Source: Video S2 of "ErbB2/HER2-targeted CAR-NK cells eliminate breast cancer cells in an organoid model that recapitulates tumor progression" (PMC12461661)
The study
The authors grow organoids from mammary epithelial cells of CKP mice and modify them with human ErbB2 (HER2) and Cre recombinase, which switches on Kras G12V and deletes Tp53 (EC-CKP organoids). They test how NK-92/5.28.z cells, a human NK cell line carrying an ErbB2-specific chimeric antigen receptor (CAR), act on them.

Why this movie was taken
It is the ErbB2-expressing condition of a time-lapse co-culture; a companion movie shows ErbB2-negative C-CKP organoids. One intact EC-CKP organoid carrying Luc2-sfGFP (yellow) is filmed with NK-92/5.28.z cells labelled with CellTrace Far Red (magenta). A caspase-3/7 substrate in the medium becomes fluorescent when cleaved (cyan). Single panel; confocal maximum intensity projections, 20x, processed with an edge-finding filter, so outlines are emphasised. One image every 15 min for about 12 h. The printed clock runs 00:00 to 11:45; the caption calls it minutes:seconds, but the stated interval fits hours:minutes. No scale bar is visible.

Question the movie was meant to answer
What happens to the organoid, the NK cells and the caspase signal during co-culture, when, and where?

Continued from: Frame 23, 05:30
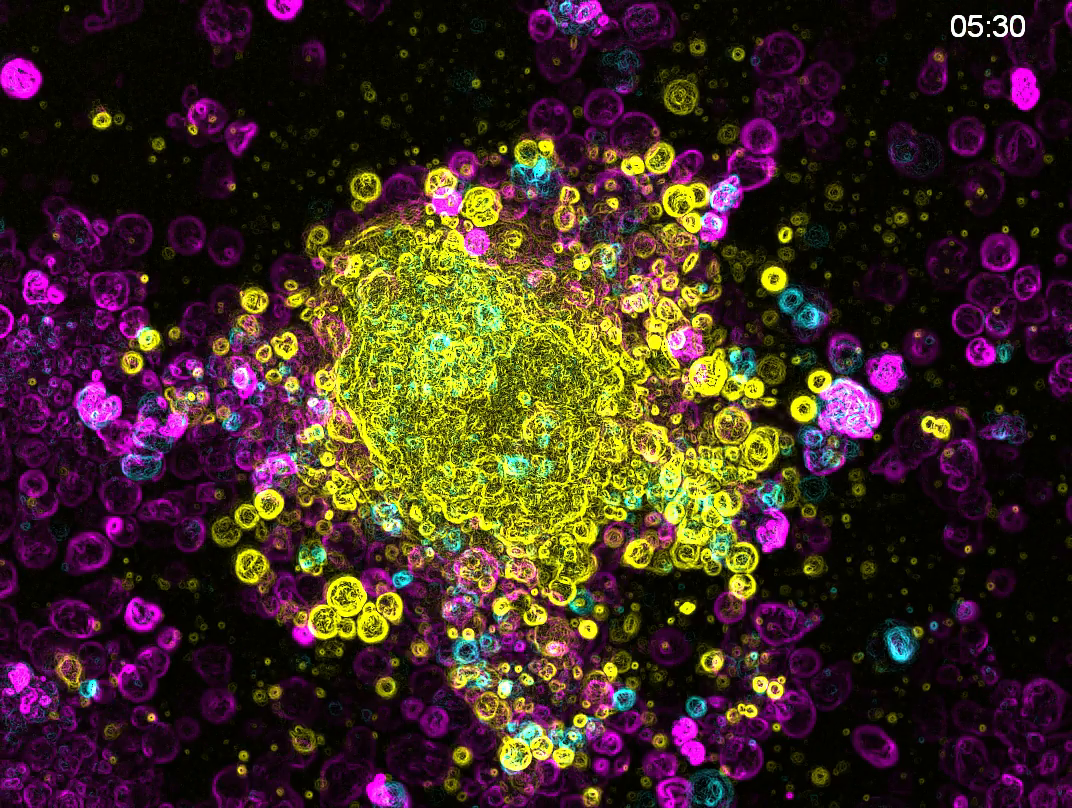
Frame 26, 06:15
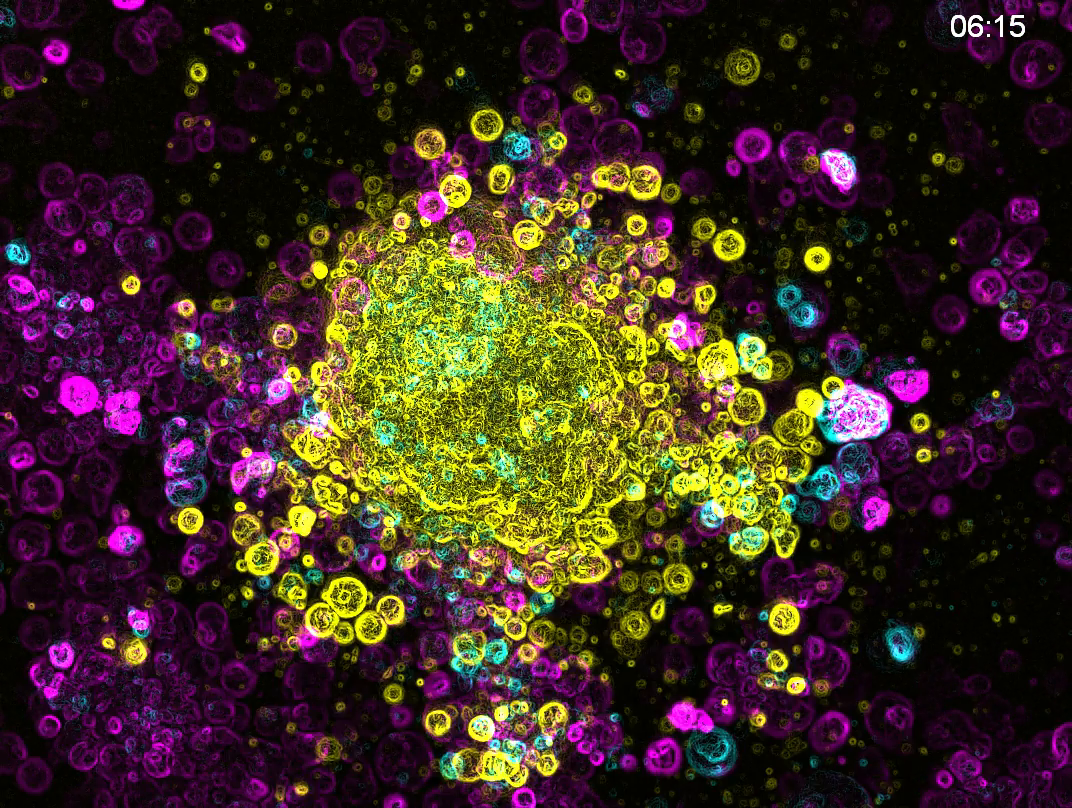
The organoid's remaining epithelium pulls into a rounder core while apoptosis becomes more widespread across its upper half. Caspase-3/7 signal there spreads from separate spots into a broad, mottled patch between 05:45 and 06:15, and the caspase-positive share of the core's centre roughly doubles, from about 6% to 12%, so my view that it was not multiplying no longer holds. This fits more cells activating caspases, at the surface or deeper, although spread and accumulation of cleaved substrate could contribute.

The wedge's lower end shortens, its right side fills out, and the regained upper left shoulder fades again into weak sfGFP and CellTrace. The rounding probably combines shedding with contraction of still-connected cells; a shift in position could also change the outline. A slender epithelial cell off the upper right edge at 05:45 is replaced by rounded cells by 06:00, again without sustained escape.

On the right flank, some rounded sfGFP-bearing cells now carry caspase signal, consistent with apoptotic targets. The large CellTrace-bright body also develops a strong caspase margin at 06:15, from its own dying cells or from neighbours packed against it.

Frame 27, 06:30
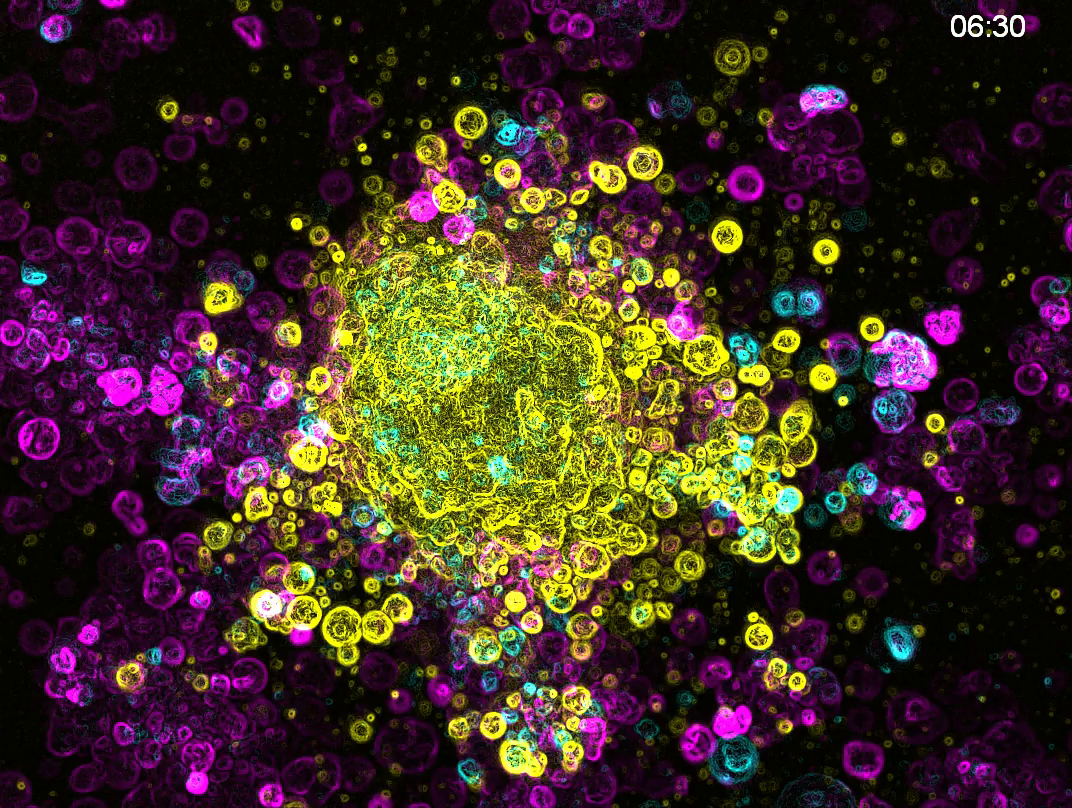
The organoid's core largely holds its size over this interval, while apoptosis continues within it and among the epithelial cells it has shed. The broad, mottled caspase-3/7 patch over the upper half persists without clear expansion, and one spot lower in the core becomes brighter and more compact, consistent with an individual cell activating caspases, at the surface or deeper. Rounded cells bulge along the lower right edge, so adhesion there is probably still loosening.

On the right flank, a rounded body with an sfGFP rim now shows strong caspase signal, supporting apoptosis in shed targets. The large CellTrace-bright body moves outward together with its caspase-positive and CellTrace-bright neighbours, suggesting passive drift of a loose clump rather than NK cells homing to the organoid. It looks more lobed and its caspase signal is patchier, which fits a blebbing effector or a loosening cluster. Beyond the left flank, two CellTrace-bright bodies move closer to the organoid, but nearby cells shift similarly, so directed migration is unproven.

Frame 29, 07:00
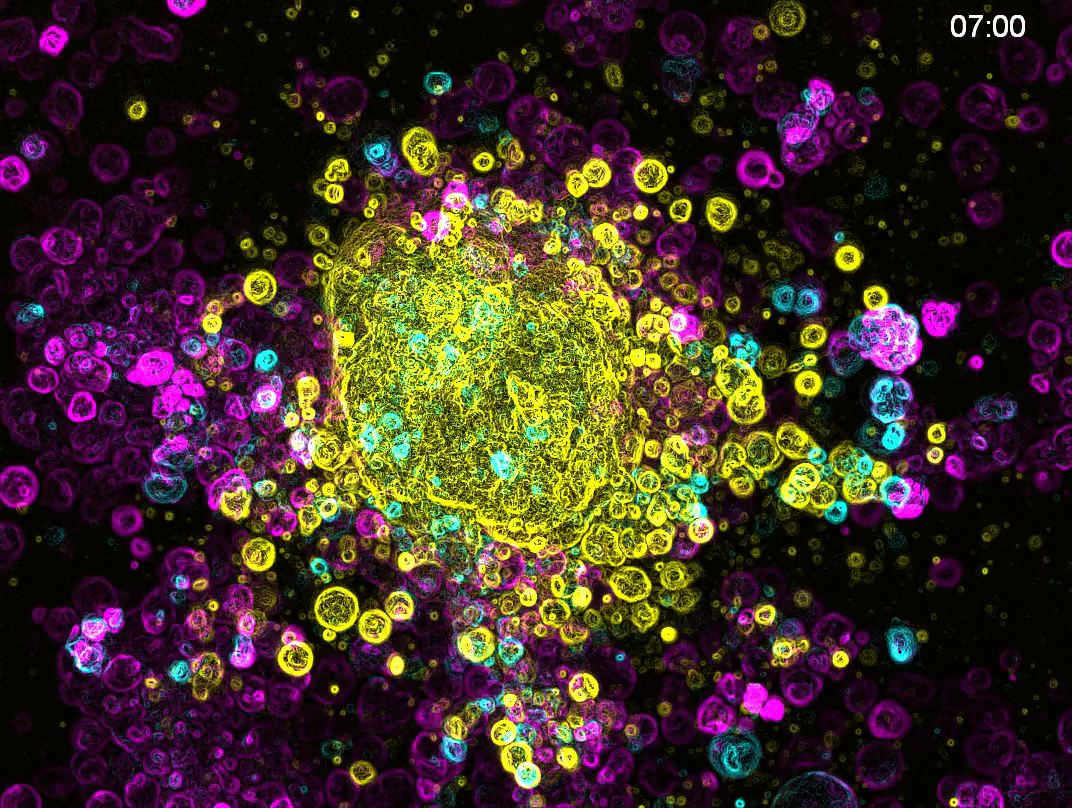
The organoid sheds epithelial cells from its right flank as a loose group, while its main mass changes little in size. The shed cells spread outward into a short chain by 06:45 and meet a CellTrace-bright body by 07:00. Moving together suggests residual adhesion or shared drift rather than active escape. Many still hold sfGFP, with caspase-3/7 activity in or beside only some, so detachment and caspase activation remain unsynchronised.

Over the core, the upper caspase patch persists and brighter spots stand out within it, while the lower half catches up as separate spots there, including a small group at the lower left, brighten. Cells in both halves are therefore now activating caspases. The separate lower spots favour cell-by-cell apoptosis rather than a front advancing from the upper patch, with depth still unresolved. The upper left shoulder regains a smooth sfGFP edge by 07:00, so its fading was not a lasting loss; surviving epithelium may have tightened or shifted into view.

A CellTrace-positive cluster beyond the lower left flank gains caspase signal from 06:45, again consistent with dying effectors. The large right-flank body stays lobed but stops drifting outward.

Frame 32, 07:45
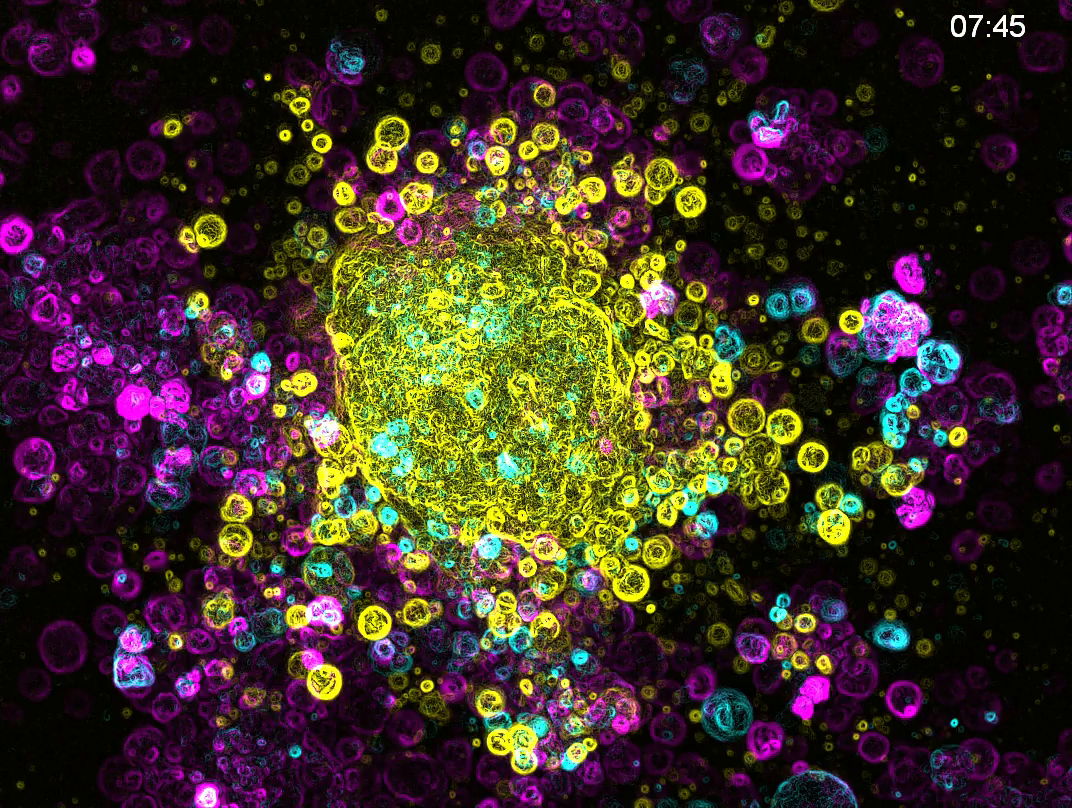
The organoid's core again holds its size, while death continues on and around it. The upper left shoulder stays sharply bounded and a more continuous edge forms along the upper right by 07:30, probably where joined epithelial cells tighten after shedding. The lower border becomes bumpy with rounded cells, so adhesion still fails there.

A caspase-positive group at the core's lower left grows brighter from 07:15, next to a CellTrace-bright body at the rim that also carries caspase and sfGFP signal. This fits local NK killing, with an effector perhaps dying there too. A small CellTrace spot over the core's right side from 07:30 could be an NK cell or fragment entering, or one lying above.

The shed right-flank chain disperses into separate cells, weakening the idea of lasting adhesion between them. Below the large CellTrace body, caspase-positive bodies form a string by 07:30, probably through apoptotic fragmentation or gathering debris; one larger body shifts up beside it.

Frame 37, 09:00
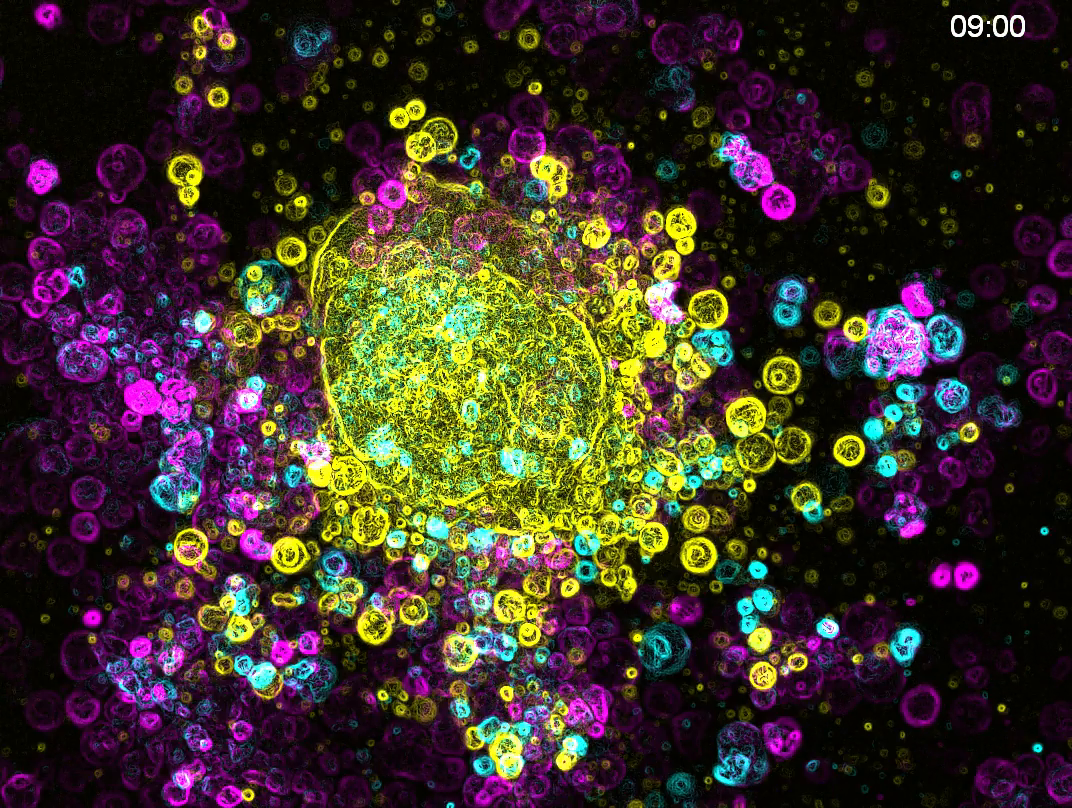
Apoptosis spreads further across the organoid's surviving epithelium, which smooths its outline without getting smaller. Caspase-3/7 signal grows from about 16% to 22% of the core's centre, in its upper and lower halves alike, with compact spots still bright below. It also increases among detached bodies below and to the left, so apoptosis continues well after shedding.

From 08:15 the top becomes hazy with overlapping CellTrace, and by 09:00 a thin sfGFP border still bounds this dim cap, while a sharp inner edge curves down the right side. The intact ErbB2-negative companion organoid shows a similar dim margin, inner edge and overlapping NK outlines without breaking up. The cap is therefore probably a thin margin with NK cells above or below it; swollen, dying epithelium that has lost sfGFP remains possible. The inner edge may likewise mark where the thick mass begins, or joined cells tightening.

On the right flank, the caspase-positive string disperses, favouring loose debris over a joined structure. A CellTrace-bright body below it becomes beaded, then dims with faint caspase signal, consistent with a dying effector. A CellTrace-bright pair moves away from the organoid, by migration or drift.

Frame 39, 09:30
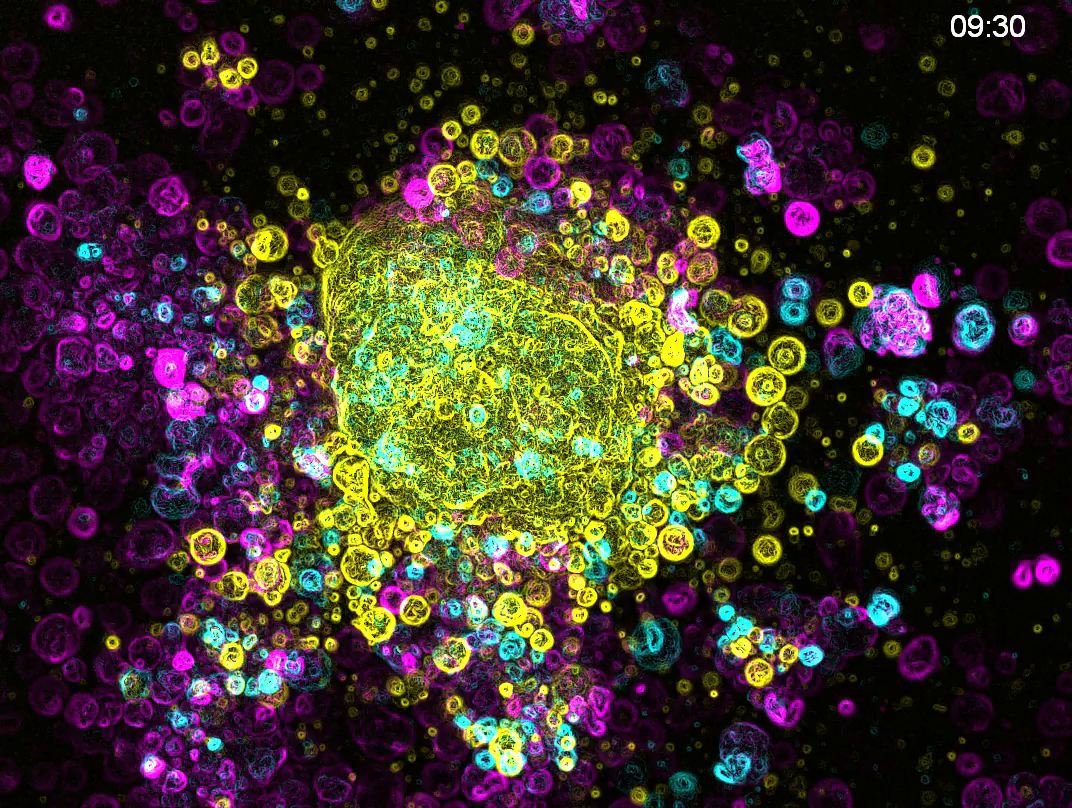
The organoid's tightened oval does not last: its surviving epithelium spreads into a broader, more angular core. The curved inner edge along the right side stays recognisable at 09:15 and, less sharply, at 09:30, while sfGFP-rich texture extends outward past it. The smooth left border becomes rough and indented. Relaxing cell contacts, blebbing or a turning mass could each explain this, so the outline at 09:00 was probably not that of a stable sealing layer. The upper left part of the dim cap regains sfGFP texture, so that part was not simply dead tissue; its upper right part remains hazy with CellTrace.

Caspase-3/7 spots over the core keep nearly the same arrangement, suggesting persistent activity or retained product rather than a new wave. Several large, rounded cells beside the right flank still hold sfGFP without clear caspase signal, so swelling and detachment remain separable from caspase activation.

The large CellTrace-bright body loses much of its caspase margin as a caspase-positive neighbour separates, so part of that signal probably belonged to adjacent cells. The CellTrace-bright pair moves outward faster than nearby bodies but stays rounded; drift remains possible.

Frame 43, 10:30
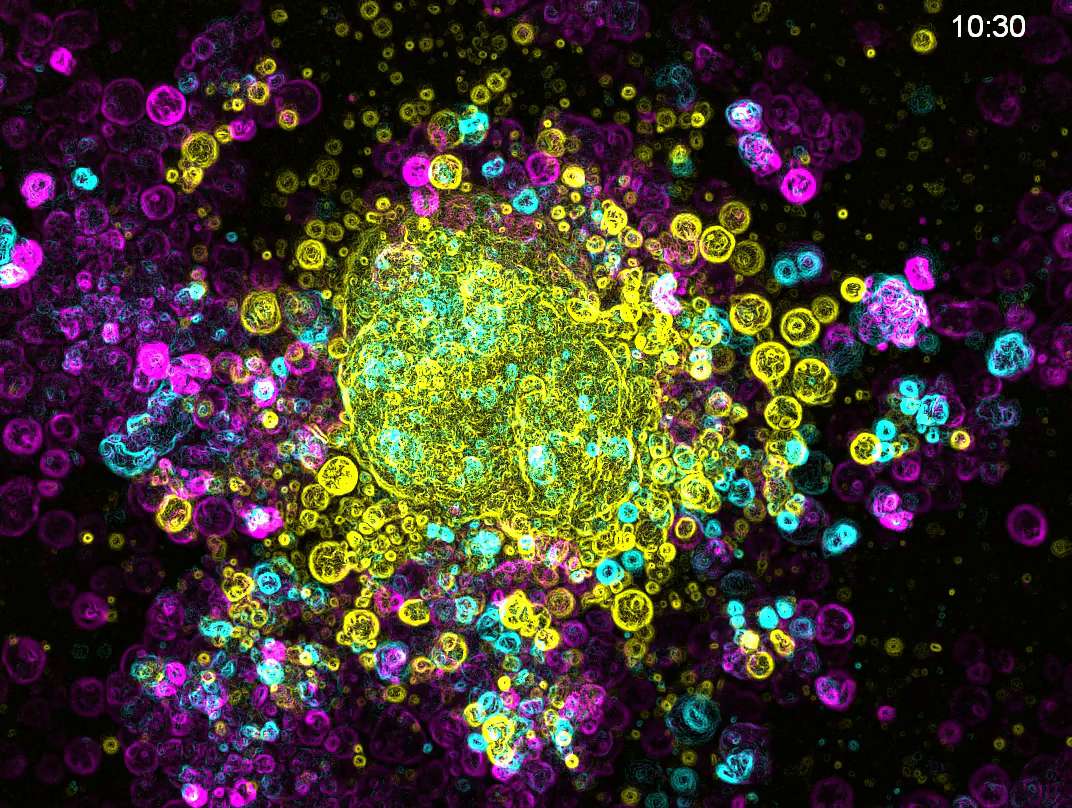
The organoid's remaining epithelium tightens once more, into a rounder mass with a smooth left and lower-left border by 10:30, while small rounded cells pile up outside that edge. A curved boundary appears within its lower right side by 10:00 and persists, and the upper right rim becomes notched. The core may be splitting into lobes, or folding as joined cells contract around dying ones. Smoothing and roughening have now alternated repeatedly, so neither marks a lasting state.

Caspase-3/7 activity rises slightly over both halves of the core, from about 24% to 27% of its centre, and stays heavier on the left, as it has since about 06:00. A few further cells may be activating caspases, but the small change also fits accumulation of cleaved product, and depth stays unresolved.

Beside the right flank, swollen sfGFP-bearing cells remain largely caspase-negative. A caspase-positive body below them moves toward the organoid past slower neighbours, by drift or residual motility. Beyond the left flank, a large caspase-positive body with little sfGFP brightens and elongates, perhaps a dying effector or clump.

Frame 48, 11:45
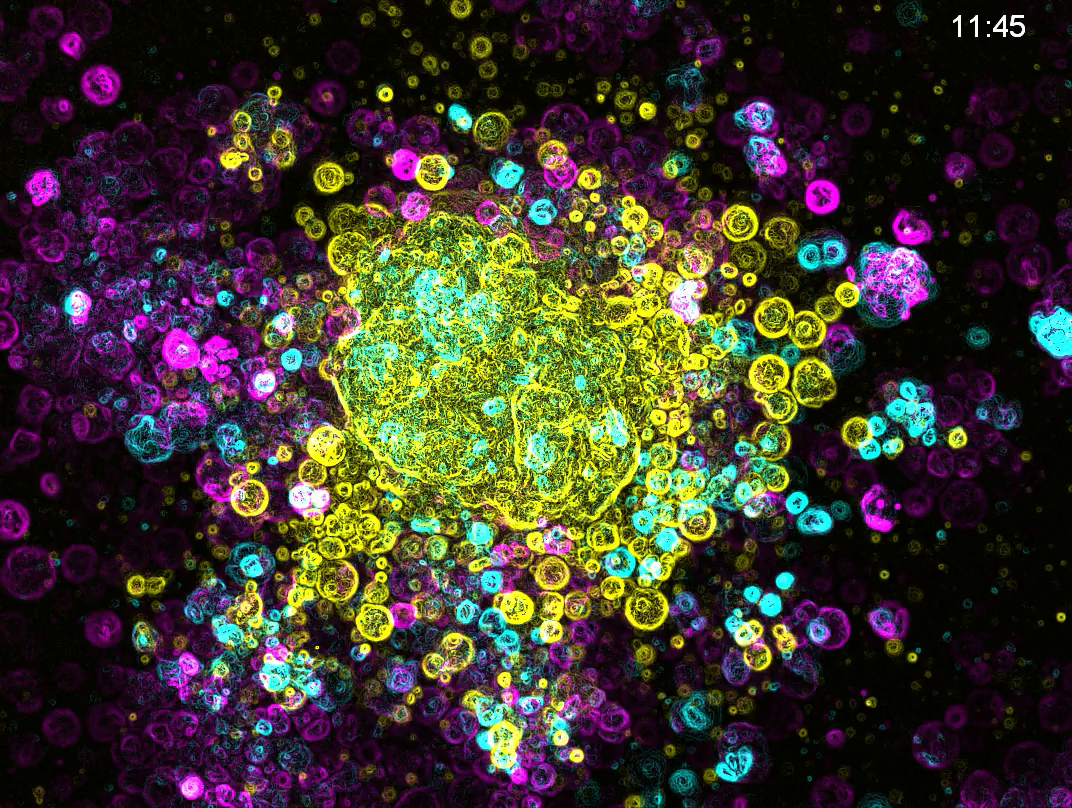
The organoid's remaining epithelium partitions into lobes while apoptosis concentrates in its upper lobe, but it is not fully destroyed when filming ends. The upper right notch deepens, while the curved boundary at the lower right becomes the edge of a rounded lobe. This favours splitting over simple folding, probably as joined cells contract around failing contacts. Caspase-3/7 signal strengthens over the upper lobe by 11:45, so further cells there are probably activating caspases, at unresolved depth. Over the core as a whole it levels off, at about 27% of the centre, while it still rises slowly in the surrounding shell; new caspase activation in the core may be slowing, or losses from dying cells may balance it. Small rounded cells pile up below the lower left rim.

Some dying cells around it seem to lose membrane integrity. A caspase-bright body beyond the left flank swells and dims by 11:00, then fades, consistent with secondary necrosis; the elongated body nearer the organoid rounds and dims too. A swollen sfGFP-bearing cell by the left rim fades after 11:00 without clear caspase signal, suggesting lysis, so apoptotic blebbing is probably not the only route. Swollen right-flank cells still hold sfGFP, so target death remains asynchronous.

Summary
ErbB2 on the tumour epithelium is the antigen recognised by the CAR on the NK-92/5.28.z cells. From other work, this contact triggers perforin and granzyme release and caspase activation, which p53 loss could blunt (PMC6754511). At 00:00 the organoid is cohesive and almost free of caspase-3/7 signal, with NK cells already at its rim. By 00:15 to 00:30 rim cells round up and bleb at several places, and by 01:15 to 02:00 the damage encircles the organoid, leaving a core about a fifth smaller inside a shell of detached cells and fragments. Direct killing and lost adhesion probably combine here. After that the core shows no clear net shrinkage to 11:45; its border repeatedly smooths and loosens. Caspase activity appears first at the rim and in shed bodies, rises over the core from about 02:00, covers about 12% of its centre by 06:15 and 22% by 09:00, then levels off near 27% from 10:30, concentrating in the upper lobe. A lobed, sfGFP-bearing core survives. Caspase signal also marks some CellTrace-positive cells.

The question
The movie answers much of it. The organoid loses its outer epithelium rapidly between 00:00 and 02:30, then persists as a core of nearly constant size to 11:45. NK cells surround it at 00:00, mix with the dying shell by 02:30, and later lie around it rounded, clumped or fragmented. Caspase signal rises about a hundredfold in area across the field, from the rim to the shed cells and core. In the companion movie the ErbB2-negative organoid stays cohesive under NK contact, its outlined area grows about 1.8-fold, and final caspase area in the field is about 17 times smaller. This supports ErbB2 dependence, though each movie shows one organoid; CAR dependence still needs NK cells without the CAR. The companion also has NK outlines overlapping a dim rim without breakup, so such overlap here does not show invasion. Caspase depth is unresolved and synapses are not visible.

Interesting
First, epithelial breakup precedes widespread caspase signal: fragments rise about tenfold by 01:15, while the core stays at baseline until about 01:30, and swollen cells still caspase-negative at 07:45 and 11:45 retain sfGFP. In HeLa cells attacked by an NK-92 derivative, caspase-3 activity began about 10 min before visible death (PMC6092488). Perforin damage, caspase-independent death, simple detachment or slow reporter accumulation could explain the difference. I am confident of the mismatch, not its cause. Caspase inhibition, perforin-deficient effectors and a membrane-integrity dye would separate these.

Second, the core resists after the fast first phase, even as caspase signal over it keeps rising until about 10:30. Dying cells may stay in place, joined cells may contract and limit access, NK cells may tire, or ErbB2 may vary. I am fairly sure that its size stops falling, unsure of contraction. Myosin inhibition, fresh NK cells and ErbB2 staining of the surviving core would test these.

Third, some CellTrace-positive bodies carry caspase signal. The companion also gains some late in filming, so culture stress probably accounts for part; activation or fratricide after acquiring target antigen, shown for mesothelin CAR T cells (PMC9313125), could add to it here. Confidence is moderate, because overlap with targets is possible. NK cells cultured alone, z-resolved imaging and ErbB2 staining of effectors would help.

